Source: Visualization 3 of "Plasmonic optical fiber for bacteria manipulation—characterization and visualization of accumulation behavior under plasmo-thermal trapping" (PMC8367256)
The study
The authors build a gold-coated array of microstructures (125 × 125 µm) on the end of a thin optical fiber (220 µm diameter). Laser light sent down the fiber heats the gold very locally. They film how bacteria in the surrounding liquid respond, with possible use in drug delivery in mind.

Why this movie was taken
It is the lower-magnification view, showing a wider area around the fiber tip (about 1300 × 975 µm). A dense suspension of live E. coli K12 J53-1 in phosphate buffered saline fills a thin chamber between two coverslips, with the fiber inserted from one side. The laser is 785 nm, 4.7 mW at the tip. Imaging is transmitted white light with no fluorescent marker; bacteria block or scatter light, so darker pixels mean more bacteria. The fiber also looks dark. Single panel after an opening title card. An on-screen label gives playback speed (x8 in the last frame) and laser state (OFF in the last frame). No clock is known. Scale bar 200 µm.

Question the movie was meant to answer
Does the laser state affect the distribution and movement of bacteria around the fiber tip, and if so, how far from the tip and how quickly?

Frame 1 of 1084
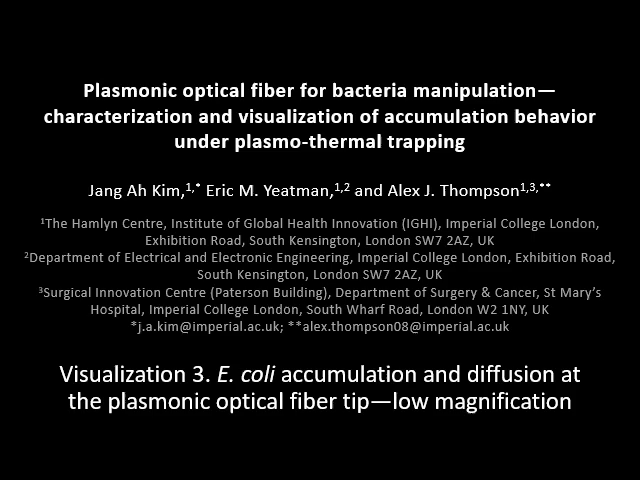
The system is a dense suspension of live E. coli, rods about 1 µm wide and 2 µm long, held in a thin layer of buffer. Phosphate buffered saline offers no carbon source, so the cells should hardly grow, and any local change in density over minutes should reflect movement rather than division. Known E. coli can swim by rotating flagella at roughly 20 µm/s and sense temperature through chemoreceptors such as Tar and Tsr, but whether this strain is swimming here is not given. Without swimming, Brownian motion would take hours to carry a cell 100 µm.

The gold array on the fiber tip turns laser light into heat, which should spread through a few hundred micrometres of water within about a second. The warmed liquid could carry cells by convection, drive them along the temperature gradient by thermophoresis, or alter their swimming. Optical forces would probably act only very near the gold. The distance and speed of any response will help separate these.

No bacteria are visible yet: this is the title card, so their starting distribution and the laser state remain unknown. Its wording announces accumulation and diffusion at the tip, which the coming frames must show.

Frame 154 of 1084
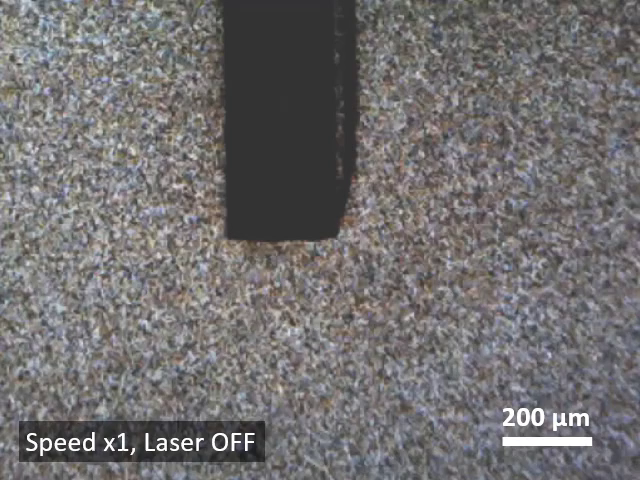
With the laser off, the E. coli are spread almost evenly through the buffer, so the suspension starts without a visible crowd or a depleted zone at the tip. The fine grain produced by many overlapping cells continues with similar texture along both sides of the fiber and beyond its end. Only a faint dark fringe borders the end face, too slight to separate from the fiber's own blurred edge. The unheated gold and glass have therefore not gathered many cells, and no dense band suggests cells collecting along an oxygen gradient. The broad shading toward the edges of the field is probably uneven illumination.

The chamber probably has to be at least as deep as the 220 µm fiber, leaving room for warmed liquid to rise and circulate, so convection is a real candidate once heating begins. This single view of the cells cannot show whether they are swimming or drifting, but it gives the baseline against which any laser-driven darkening can be judged.

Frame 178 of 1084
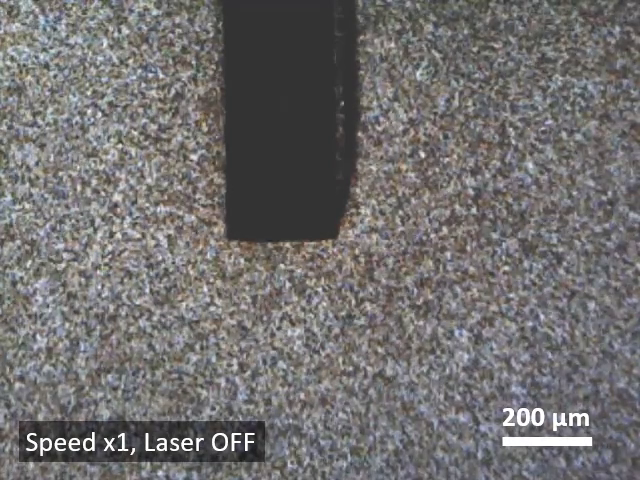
With the laser off, the E. coli remain spread through the buffer with no crowd or clearing at the fiber tip, so the suspension holds its unheated baseline. Fine details of the cell pattern change from place to place, but some coarser patches next to the fiber stay almost where they were, and no stream toward or away from the end face stands out. Strong bulk flow is therefore unlikely before heating.

This fits cells jostled by Brownian motion, perhaps with some swimming in random directions: either would reshuffle neighbours without changing local density. Overlapping cells cannot be followed singly, and the crisper grain is probably video compression, so motility remains unsettled. The interval is only 24 frames at x1, probably about a second, too short to rule out slow drift. It does mean that a quick, directed movement after switch-on would stand out against this background.

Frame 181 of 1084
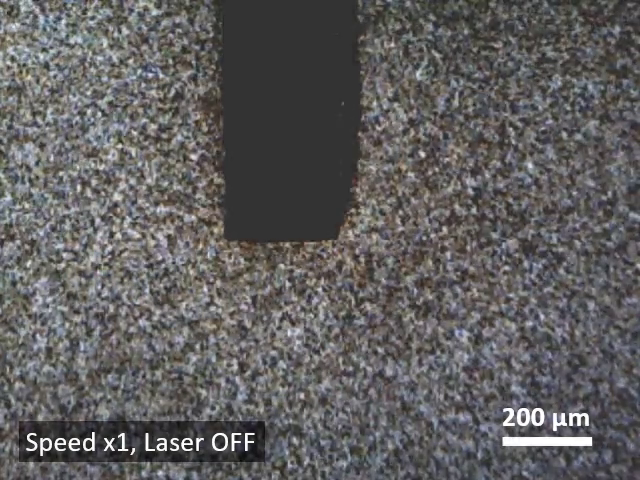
The E. coli have not visibly redistributed: with the laser still labelled off, they remain spread around the fiber with no new crowd or cleared zone at the tip. The whole suspension darkens within a single frame, far from the gold as much as beside it, yet recognisable patches of cells next to the fiber keep their places. Cells could not gather everywhere at once, and neither swimming nor convection could raise density across more than a millimetre without moving the pattern. The step is therefore probably a change in lamp or camera exposure, which also hides the faint streak along the fiber's side.

This matters because darkness is the only measure of bacterial density here. Any later accumulation should be judged by how much darker the tip becomes than distant suspension, using this dimmer state as the new baseline. The persistent pattern also argues against a long gap in the recording and again against fast bulk flow before heating.

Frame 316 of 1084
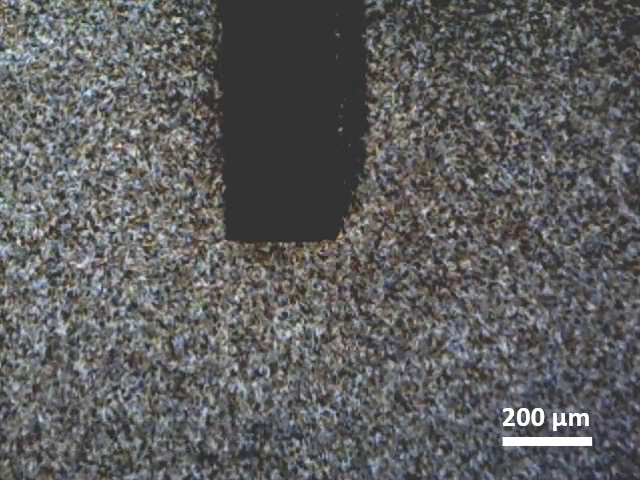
The E. coli keep their unheated distribution over this longer baseline, with no sustained crowd, cleared zone or stream at the fiber tip. The laser is labelled off for nearly the whole interval. The label has gone by the current frame, so the state there is unknown, but no response is visible yet.

The grain keeps its place on every side of the fiber, with no shared drift as fast as 1 µm/s, so bulk flow before heating is negligible. It is reshuffled only slowly: over half the pattern survives about 4 s. Cells swimming at 20 µm/s should erase such fine grain in well under a second, so most of the visible cells are probably jostled by Brownian motion rather than swimming vigorously, although overlapping layers could hide a motile minority.

A dark margin along one flank of the fiber widens by roughly 10 µm, but not at the gold-coated end. The opposite flank and the end face stay put, so the fiber has probably not shifted. Cells settling or collecting in the shelter of the fiber could produce this, as could dimmer light at its curved side.

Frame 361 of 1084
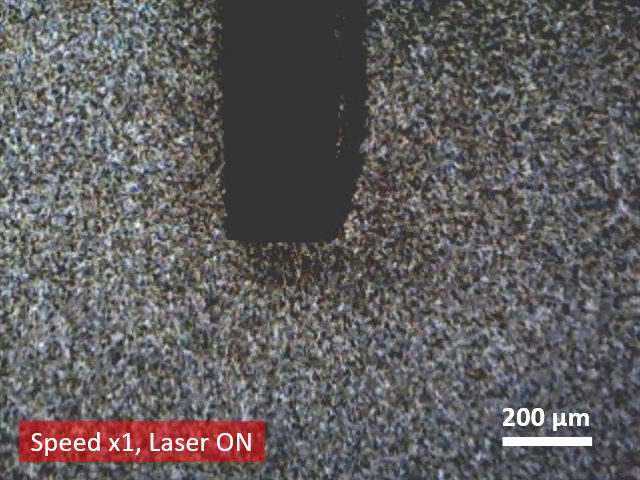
With the laser now on, the buffer starts to carry the E. coli toward the heated gold, and they begin crowding there. The grain ahead of the end face drifts back toward it, while the grain on both sides drifts in toward the fiber, all beginning about when the laser label changes. The apparent speed is around 10 µm/s, probably an underestimate because overlapping layers blur together. A darker zone builds in front of the face and around its sloping corner, reaching roughly 100 µm out, while the distant suspension does not darken.

The 45 frames at x1 probably span about 1.5 s. Brownian motion would move a cell about a micrometre in that time. Biased swimming should not set the whole suspension drifting at once, and thermophoresis should fade with distance from the gold, yet cells 400 µm ahead move too. Convection, with liquid warmed at the gold rising and drawing in cell-laden buffer, is therefore the likeliest carrier.

Heated water could also bend the lamp light and darken the tip, but that should level off soon after heating; continued growth would favour real accumulation.

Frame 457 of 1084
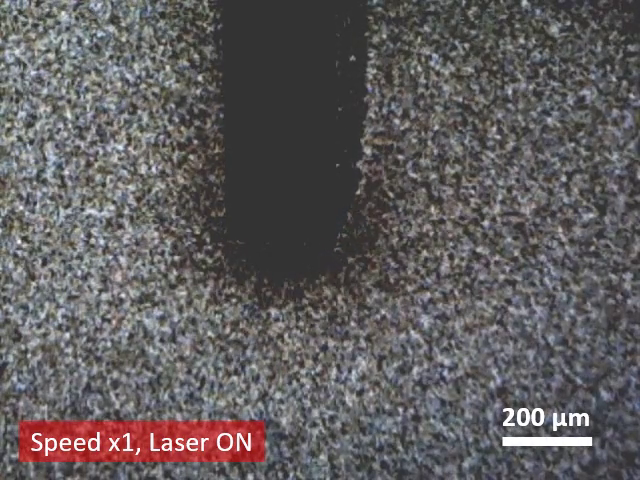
The E. coli keep piling up at the heated gold, packing into a dense cap while the inward stream of buffer continues at around 10 µm/s. A compact core appears first a few tens of micrometres ahead of the end face, with a paler strip between it and the gold. The core then widens and the strip almost fills, until the cap reaches the camera's darkest level out to about 90 µm. A thinner halo of cells extends roughly 150 µm ahead and wraps back along both flanks.

This continued growth, over probably 3 s, favours real accumulation over the bending of light by warm water. The core's start away from the face could mark slow water where the converging streams turn, or cells initially held off the hottest surface.

Flow alone cannot explain the crowd, because circulating water carries cells out again unless something retains them. Thermophoresis, settling or biased swimming could do that. In later work with similar fibers, non-motile Klebsiella gathered even more strongly than E. coli, and gathering was seen in salt buffer but not in water; the authors propose attraction by a thermoelectric field near the gold [PMC10353699]. This movie cannot test that. No distant clearing is visible.

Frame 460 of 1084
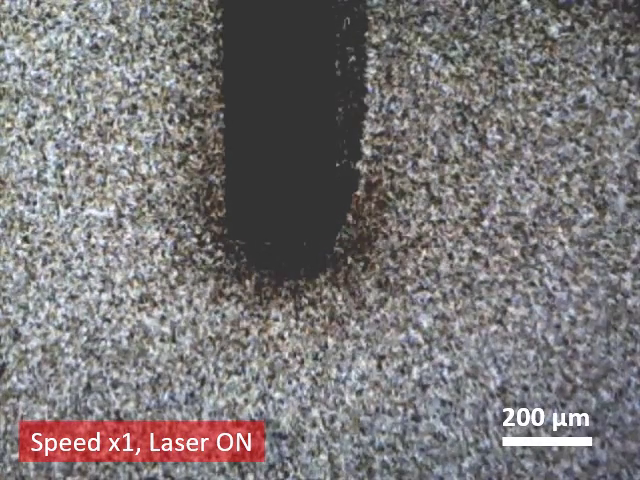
The E. coli probably have not dispersed: the dense cap persists at the gold while the laser stays on, and only the brightness of the view changes. Over three frames at x1, probably about a tenth of a second, the whole suspension brightens, including areas hundreds of micrometres from the heat. A swimmer at 20 µm/s would cover only about 2 µm in that time, and the grain keeps its pattern across the step, so a lamp or camera exposure change explains it better than cells leaving.

The brighter view shows the crowd's structure more clearly. An opaque core still bulges roughly 80 µm ahead of the end face. The halo on the flanks now looks fainter, but its reach ahead of the tip is almost unchanged when judged against the distant suspension. The core still sits at the camera's dark limit, as the fiber does, so how densely its cells are packed cannot be read from it.

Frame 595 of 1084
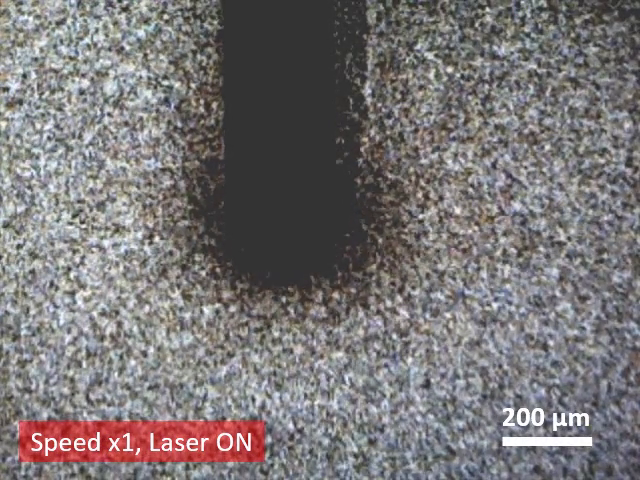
The E. coli go on accumulating while the gold stays hot, but the crowd now grows mainly sideways and back along the fiber. Its opaque core covers the sloping corner and rounds into a cap across the full fiber width, while its front edge advances only about 15 to 20 µm, to roughly 100 µm from the end face. A sparser halo thickens along both flanks, with no sustained outward spread ahead of the tip.

This growth at steady brightness, over probably 4 to 5 s at x1, confirms that the exposure step hid no dispersal. It also further weakens bending of light by warm water, which should largely settle sooner.

Buffer keeps streaming in from ahead and from both sides at around 10 µm/s, and along the flanks it moves forward toward the tip. A nearly stationary front despite this steady supply suggests that cells are passed on around the corners or carried out of the imaged layer. The inflow reaches at least 400 µm, so cells are drawn from a broad volume.

Far back on one flank, the dark strip beside the fiber clears gradually until grain shows through. It is therefore probably not glass; cells lodged there may be swept forward by the stream.

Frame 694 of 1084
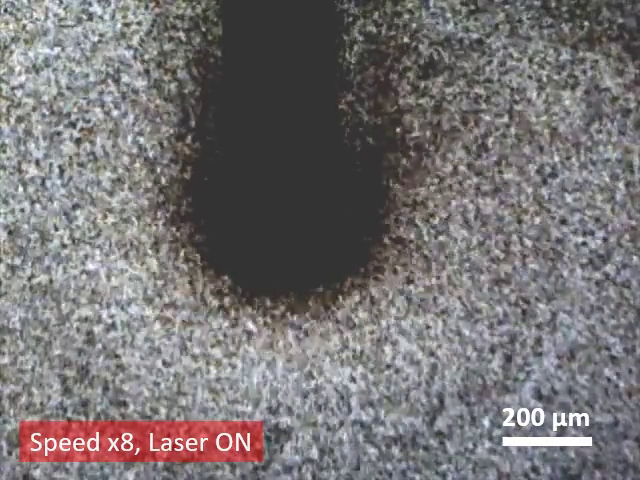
The E. coli keep gathering around the heated gold, and the crowd is now a dense bulb enclosing the tip. Its opaque part spreads to roughly 450 µm across, widest behind the end face, while its front moves only about 20 to 25 µm farther out. A sparser halo also extends back along both flanks. Playback switches to x8, so this probably covers some 20 s. Exposure changes near the switch blur how much was gained then. In the later frames at x8 the width levels off while the front still creeps forward, so the sides may be nearing a balance between arrival and loss.

The grain still converges on the tip from ahead and from both sides, so the stream that started with heating is sustained. Over this longer time thermophoresis or swimming could add to it close in. The backward wrap fits buffer circulating around the tip, with cells retained in slower flow.

The suspension a few hundred micrometres ahead looks slightly paler than farther out, possibly early depletion by this steady supply, though uneven lamp light could do the same.

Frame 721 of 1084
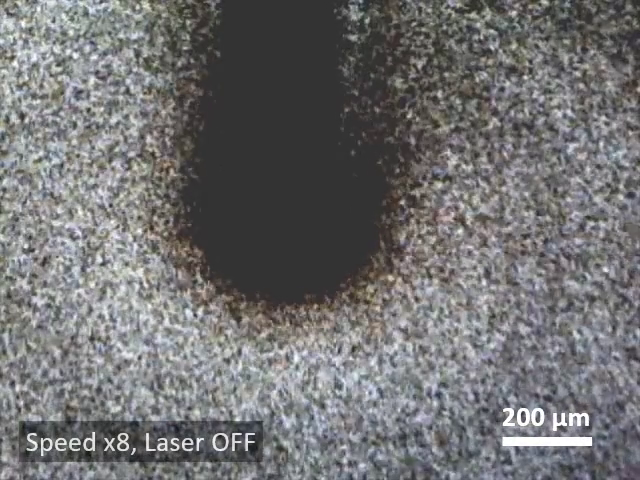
As the heating stops, the buffer stops with it, but the E. coli stay packed around the tip. The inward drift of the grain ends within about a second, around when the laser label disappears, and what remains is slow local reshuffling. The opaque bulb keeps its width, and its front ends roughly 10 µm farther out than at the start of the interval, part of that gained while the gold was still hot. The interval probably spans about 7 s, with perhaps 3 s of it after the flow stops.

Heat should leave water over a few hundred micrometres within about a second, so this prompt stop is what convection driven by the gold predicts. The persisting darkness is therefore probably the cells themselves, the strongest evidence yet against bending of light by warm water. Holding the crowd for these few seconds does not require continuing flow.

Brownian motion would move each cell only a micrometre or two, whereas freely swimming cells could already spread tens of micrometres. The rim looks slightly softer, possibly early escape, but the core is too dark to show modest thinning.

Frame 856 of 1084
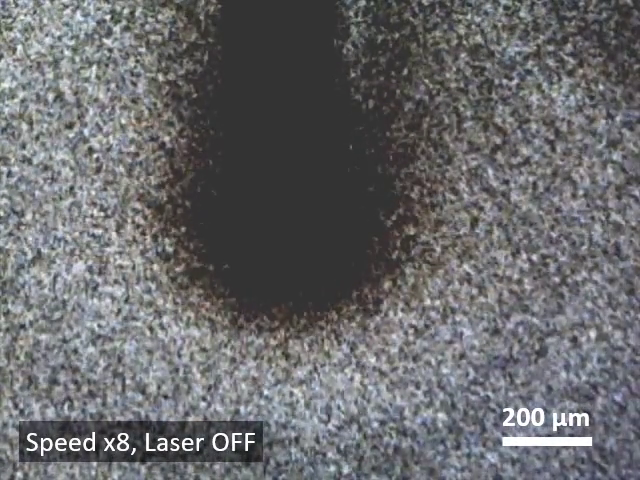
With heating off, the crowded E. coli begin to loosen and spread outward, but most of the crowd still holds together. Over probably about 35 s, the sharp rim becomes a broad, grainy fringe, spreading several tens of micrometres. Light starts to show through the outer core along the flanks, so cells there are thinning, while the opaque front moves a little over 20 µm ahead of its position at switch-off and the thinner fringe about twice as far. The change is gradual, without a burst or jet, and the surrounding suspension shows no drift as fast as about 1 µm/s, so residual convection is not carrying the cells out.

Brownian motion alone would carry a cell only about 5 µm in this time, whereas a freely swimming population could spread 100 µm or more. The intermediate rate could mean that some cells swim, that crowding slows them, or that the dense suspension slumps under its own weight.

Continued loosening suggests that heating maintained the compact crowd and that at least its outer cells are not permanently stuck. The centre remains too opaque to show how many cells have left.

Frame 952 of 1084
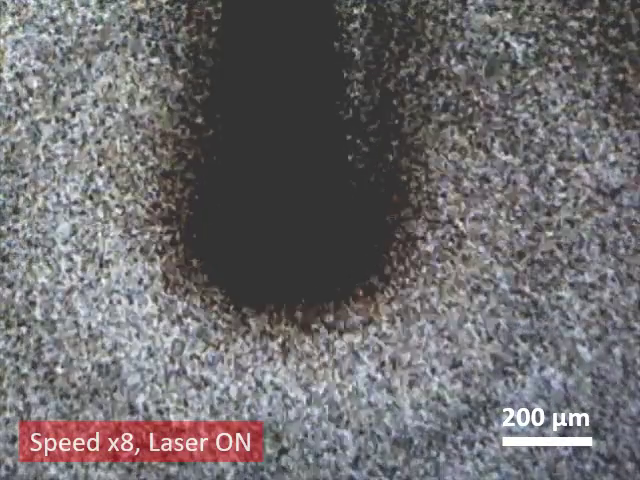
With heating off, the crowded E. coli go on loosening slowly; once the gold is reheated, the inward stream returns and they begin to pack together again at the tip. During the unheated phase, probably another 20 s, light breaks through the outer core, most clearly along one flank behind the end face, while the front barely advances. After roughly a minute without heat, most of the crowd still remains, so dispersal is far slower than assembly.

The label is missing briefly, then reads on. In that gap the grain again starts converging on the tip, from ahead and from both sides. Within probably 4 s, the core's sides beside the tip regain a smooth, opaque edge and widen, the front draws back by about 10 µm and the loose fringe ahead clears, while the rear flank stays thin. Distant suspension does not darken to match, so an exposure change is unlikely.

The restarted inflow probably sweeps loosened cells back, supporting heat as the reversible driver. Bending of light by warm water could contribute to this early sharpening. What then holds the cells against the circulating buffer remains unresolved.

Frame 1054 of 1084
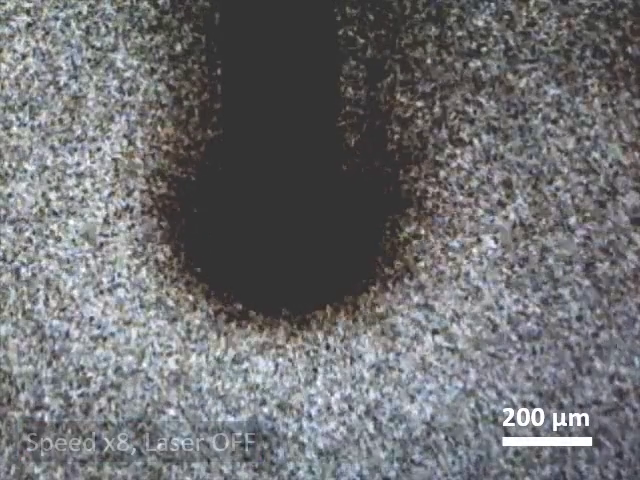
While reheated, the E. coli re-form a compact bulb around the gold, and a second heating therefore repeats the gathering. Over probably about 25 s of steady inflow, the fringe ahead clears and the opaque front first draws in slightly, then creeps out again, ending some 10 to 15 µm beyond its starting place with a sharper edge. The bulb grows a little wider, while the loosened fringe far back along one flank thins. This suggests cells moving from the fringe into the core as well as arriving from farther away. Gradual consolidation weakens bending of light by warm water, which should settle within seconds.

On the other flank, cells darken a patch behind the end face, leaving a paler strip against the fiber. Circulating buffer could hold them there, but no return loop is visible in this layer. The suspension 300 to 500 µm ahead is brighter relative to farther away than before heating, fitting shallow local depletion, though changing lamp light remains possible.

The on label fades near the end, and the inflow stops promptly at that point. In the second or two that follow, the crowd does not visibly loosen, matching the persistence after the first switch-off.

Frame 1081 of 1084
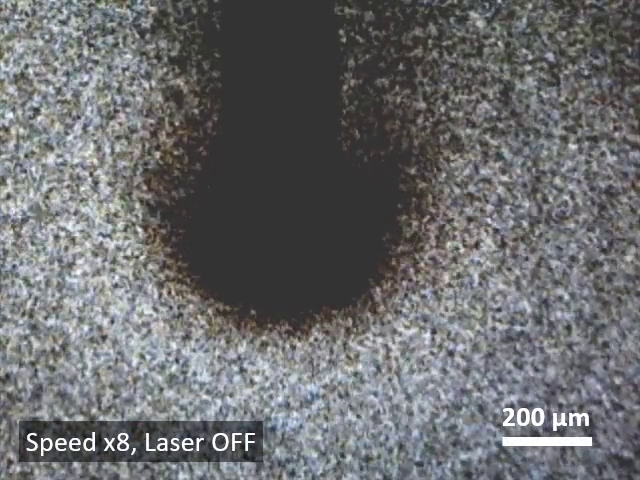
With the heating off again and the inflow stopped, the E. coli stay packed around the tip, and the crowd barely loosens over probably about 7 s. Its opaque front creeps roughly 10 µm farther out, while the grainy fringe ahead becomes slightly broader and darker. This repeats the slow start of the first dispersal.

Behind the end face little changes: the paler strip against the fiber stays about as clear as it was, and the darker patch beside it keeps its place with only slight lightening. With no drift left in the surrounding suspension, neither flow nor vigorous swimming is visibly refilling that strip. The front's small advance exceeds the micrometre or two expected from Brownian motion, so swimming by some cells or slumping of the dense crowd probably contributes.

Across both cycles, heating reversibly gathers cells within seconds into a crowd reaching a couple of hundred micrometres from the tip, drawn by a stream that starts and stops with it, whereas release takes longer than a minute. Convection is the likeliest carrier; what retains the cells is unresolved, and the movie ends before a second full dispersal.

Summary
Laser light heats the gold on the fiber tip, and *E. coli* are drawn in by buffer that streams toward it, probably by convection. With no clock, times assume about 30 frames per second. Unheated cells stayed evenly spread, without drift, through frame 316. As the ON label appeared, the suspension began converging on the tip from ahead and both sides at around 10 µm/s; by frame 361 cells were crowding there, and by frame 460 a core reached about 80 µm ahead of the face. Over some 35 s of heating the crowd became a bulb roughly 450 µm across. When heating stopped the inflow ended within about a second, but the crowd barely changed at first (frame 721), then loosened over about a minute without dispersing (frames 856–952). Reheating restarted the inflow and compacted the crowd for nearly 30 s; it still held when the movie ended, seconds after the second switch-off. Growth is too slow to explain the crowding. Light bent by warm water may add some early darkness, but darkness that persists after switch-off must be mostly cells.

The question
Yes: laser state changes both where the bacteria are and how they move. The movie shows this through the still, even baseline (316), inflow and growth with laser on (361–694), stopped flow and slow loosening with laser off (721–952) and renewed inflow and packing (952–1054). Movement responds within about a second and reaches at least 400 µm from the tip; crowding appears within one to two seconds. The opaque core finally reaches about 180 µm ahead of the face, with a sparser halo roughly 200 µm from the fiber's flanks. Release takes more than a minute and is never complete. A zone 300–500 µm ahead becomes modestly paler than farther suspension, perhaps shallow depletion, but no sharp cleared ring forms. Individual movement cannot be followed, exposure steps (181, 460) hinder density comparison, the speed is probably underestimated because layers overlap, and there is no uncoated-fiber or dead-cell control. This view shows only the inward stream; the study's companion close-up shows inflow at the lower focus and outflow above, as a convection loop requires.

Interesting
1. The crowd outlasts both heat and flow. Its edge spreads faster than Brownian motion predicts but more slowly than free swimmers, and the unheated grain changes too slowly for most visible cells to be swimming fast. Crowding, slumping or a motile minority could explain this. I am confident of the slow release, not its cause. Later work with similar fibers found that non-motile bacteria gather too, and proposed a thermoelectric attraction near the gold [PMC10353699]. Compare flagella-less and killed cells in buffers of different salt, and view the chamber from the side.

2. The first core formed slightly ahead of the gold, with a paler strip between (before frame 460). It could mark slow water where streams turn, or cells held off the hottest surface. Confidence is low to moderate. Map temperature with a dye and flow with tracer beads, and stain for viability, since heat may injure cells.

3. A dark strip along one flank widened before heating (316), then cleared gradually during heating while the fiber's other edge stayed fixed (460–595). The sloping corner is therefore probably not glass, and the fiber did not shift. Settled cells swept toward the tip would fit; changed lighting is possible. Confidence is moderate. Fluorescent cells imaged in depth would decide.

